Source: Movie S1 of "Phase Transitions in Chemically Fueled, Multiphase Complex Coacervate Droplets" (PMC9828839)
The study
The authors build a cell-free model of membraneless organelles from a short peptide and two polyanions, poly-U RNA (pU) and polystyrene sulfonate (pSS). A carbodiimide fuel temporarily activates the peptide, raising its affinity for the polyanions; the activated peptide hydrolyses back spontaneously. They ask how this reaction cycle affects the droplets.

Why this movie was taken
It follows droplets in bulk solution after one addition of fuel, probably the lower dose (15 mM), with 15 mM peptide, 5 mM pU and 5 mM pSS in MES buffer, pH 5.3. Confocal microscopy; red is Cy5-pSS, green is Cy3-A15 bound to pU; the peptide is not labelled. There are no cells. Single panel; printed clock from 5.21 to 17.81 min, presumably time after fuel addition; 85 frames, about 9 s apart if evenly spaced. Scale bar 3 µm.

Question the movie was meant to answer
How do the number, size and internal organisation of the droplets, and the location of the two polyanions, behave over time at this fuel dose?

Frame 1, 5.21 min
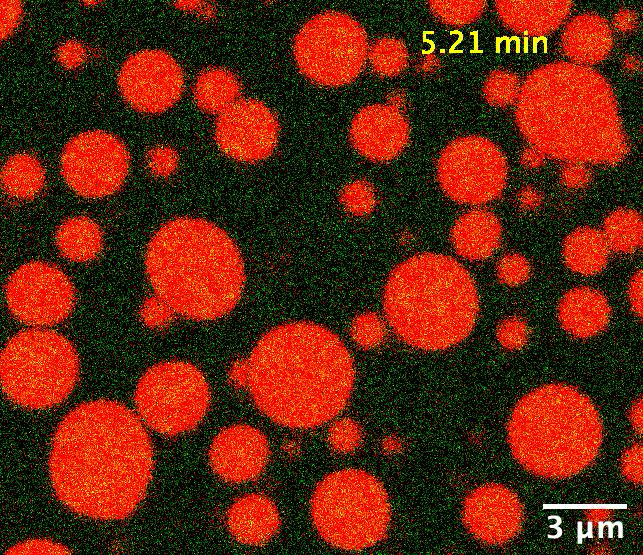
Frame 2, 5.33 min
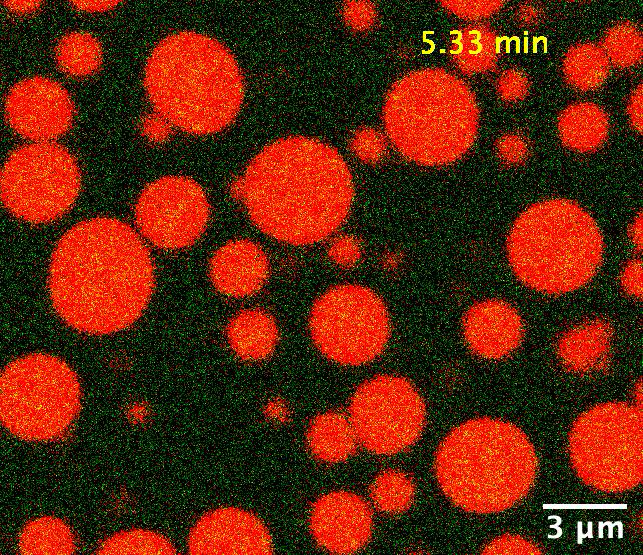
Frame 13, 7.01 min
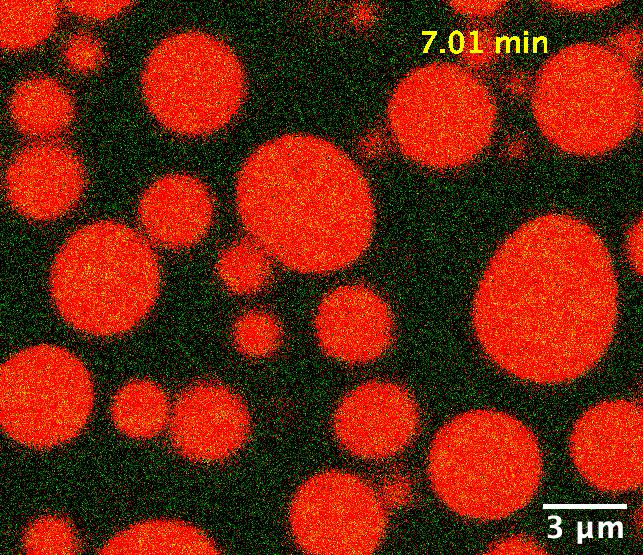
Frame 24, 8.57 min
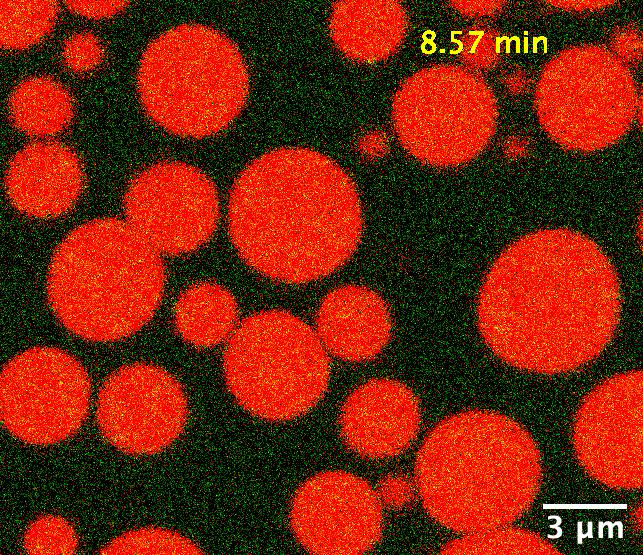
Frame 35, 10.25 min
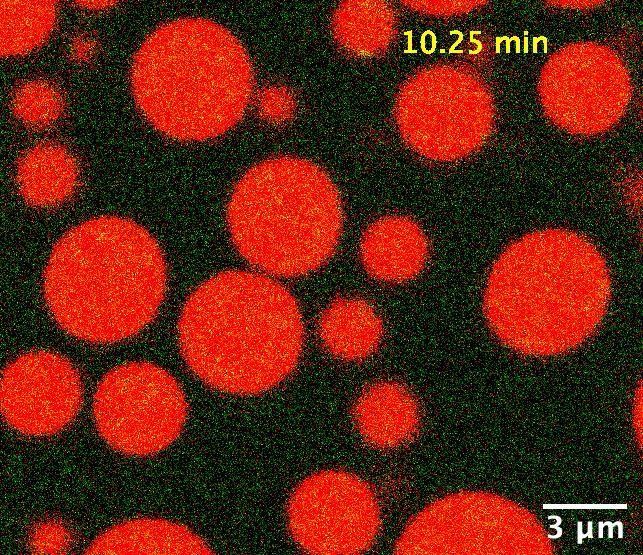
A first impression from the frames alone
Cy3-A15 enrichment dips, then rises as the pSS phase dissolves. Seen: the inside-to-outside Cy3 ratio falls from about 1.6 to 1.35 by roughly 9.4–10 min, then climbs above 2 as droplets shrink. The minimum roughly coincides with the start of volume loss. If pU were simply the weaker binder, it should leave first and the ratio should fall. Inference: early on, pSS may outcompete pU for plentiful peptide; later, pU may leave more slowly than water, peptide and pSS, for example because its chains are long. Alternatives are A15 probe retention, less Cy5–Cy3 quenching or energy transfer, bleed-through and unequal bleaching.

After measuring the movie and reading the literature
RNA-probe signal dips, then re-enters dissolving droplets
In one movie of artificial droplets running out of fuel, the RNA-probe signal inside first fades and then nearly triples above background while the droplets shrink and their main polymer's signal barely changes, but whether this shows RNA itself moving back in has not been tested.

What is untested comes first. The dye sits on an A15 probe, not on pU. No opened movie is a pU-free or Cy5-free two-colour control; s010 shows red only. SI Fig S7 has A15-pU near background in the pSS ring at 22 min, which does not sit easily with the signal measured in s008. So the signal is established in this movie; its cause is not.

These droplets are held by a short-lived activated peptide that binds pSS strongly and pU weakly. One would expect pU to leave first and stay out. Instead the Cy3 signal falls and then rises. With spots masked, the fall occurs in 4 of 4 tracked droplets measurable at both times and the rise in 7 of 7, each beyond two combined standard errors. Across all interiors the ratio goes from 1.63 to 1.33 at 9.4 min and reaches 2.20 by frame 77. Droplets of equal size show the same course while the unsaturated Cy5 median stays at 238-248. Bleaching, bleed-through and compression therefore fit poorly. The excess then plateaus (37 to 33), refocusing steepens frames 45-50, many Cy5 pixels are clipped, and the scale is uncalibrated.

The rise repeats in one of one 50 mM movie covering late dissolution. The dip could not be cleanly repeated, because shell loss dominates the earlier 50 mM movie.

The first reader's mechanism is partly supported. The fall needs no early competition: passive droplets contain pU at 1.5 mM strong-binding peptide but not 0.5 mM, with a boundary at 0.9 mM, and activated peptide is about 1.0 mM at 8 min and 0.75 mM at 10 min (read by eye). Timing agrees, but this is correlation. For the rise, simple retention fits poorly: seven droplets that shrank 2.0-4.4-fold all rose 1.76-2.02-fold. Cy3 per droplet nevertheless falls overall, and partial retention remains possible. I favour a change in affinity as the pSS phase loosens, an inference.

The paper reports late pU re-entry at 50 mM as a vacuole-linked core and no core at 15 mM. Its 15 mM figures (2b, 2d, S5, S6) do not quantify Cy3. The source is the nearest known work; a related pU-only system shows Cy3 falling during decay. What remains new is a diffuse, coreless dip and rise at low fuel, counted in one movie. Four averaged droplets showed no resolved Cy5 hole. Labelled pU and a Cy5-free sample would decide it.

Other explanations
1. Retention of long pU while other material leaves (first reader), about 15%. For: Cy3 falls less than volume (21). Against: uniform 1.76-2.02x enrichment despite 2.0-4.4x shrinkage (42, n=7). Loss plus partial retention is not excluded.
2. Probe behaviour: A15 leaves pU and binds the pSS phase, about 15%. For: free U15 is enriched there and A15-pU is near background (Fig S7, 22). Against: the authors argue A15 stays hybridised, indirectly and only at 50 mM. Untested at 15 mM.
3. Cy3 brightness (viscosity, quenching, energy transfer), about 10%. Liquefying droplets (15) could dim Cy3 and cause some of the dip; the same change should not brighten it later (established dye behaviour). Near-constant Cy5 argues against changing energy transfer. Not tested directly.
4. Bleed-through, bleaching, codec, focus, size, about 5%. Bleed-through would need Cy5 to triple; outside Cy3 is flat until frame 70; codec simulated (27); size matched (38); focus explains only part of frames 45-50. s010 cannot serve as bleed-through control (43, 44). Clipped Cy5 is a caveat.
5. Early pSS competition for plentiful peptide: not tested; passive series points the other way (24).

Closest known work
Nearest, opened: PMC9828839 (source). Same: pU re-enters shrinking pSS droplets late in the cycle at 50 mM. Left as new: a diffuse dip and rise at 15 mM, where the paper reports no core or vacuoles.
PMC7560875, opened (passages): same cycle, pU-only droplets; Cy3 intensity falls and RNA is released during decay, opposite to the late rise here.
PMC9400878, opened (passages): same peptide with pU or pSS singly; size and decay, no two-polyanion partitioning in passages read.
PMC13031873 and PMC10582082: search abstracts only, not opened.
Five searches (30, 31, 35-37) returned no title or opening describing such a dip and rise; the coverage is openly licensed papers only.

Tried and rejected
Video cross-channel leakage: red-green noise correlates 0.73 outside and 0.51 inside (26), unexpected for sequential scanning; simulated chroma subsampling reproduces it (0.75-0.82) with ratios little changed (27). Concentration by shrinkage: not supported (26, 42). Incipient core from late centre-weighted Cy3 (34 to 24): same-size early droplets show similar doming (23.6 to 14.7), so not claimed (38). s001 as a clean dip test: ratio 8.1 to 0.9, but shell light and released pU dominate, and display gain changes around frames 103-107 (32). Enrichment before cores in s008: rejected, too close in time, and its early ratio change includes falling outside signal in small crowded areas (20, 29). s010 as a bleed-through control: red-only, with no usable Cy3 channel (43, 44). Late Cy3 above 100 in one tracked droplet (21): spot contamination, replaced by masked values (42).

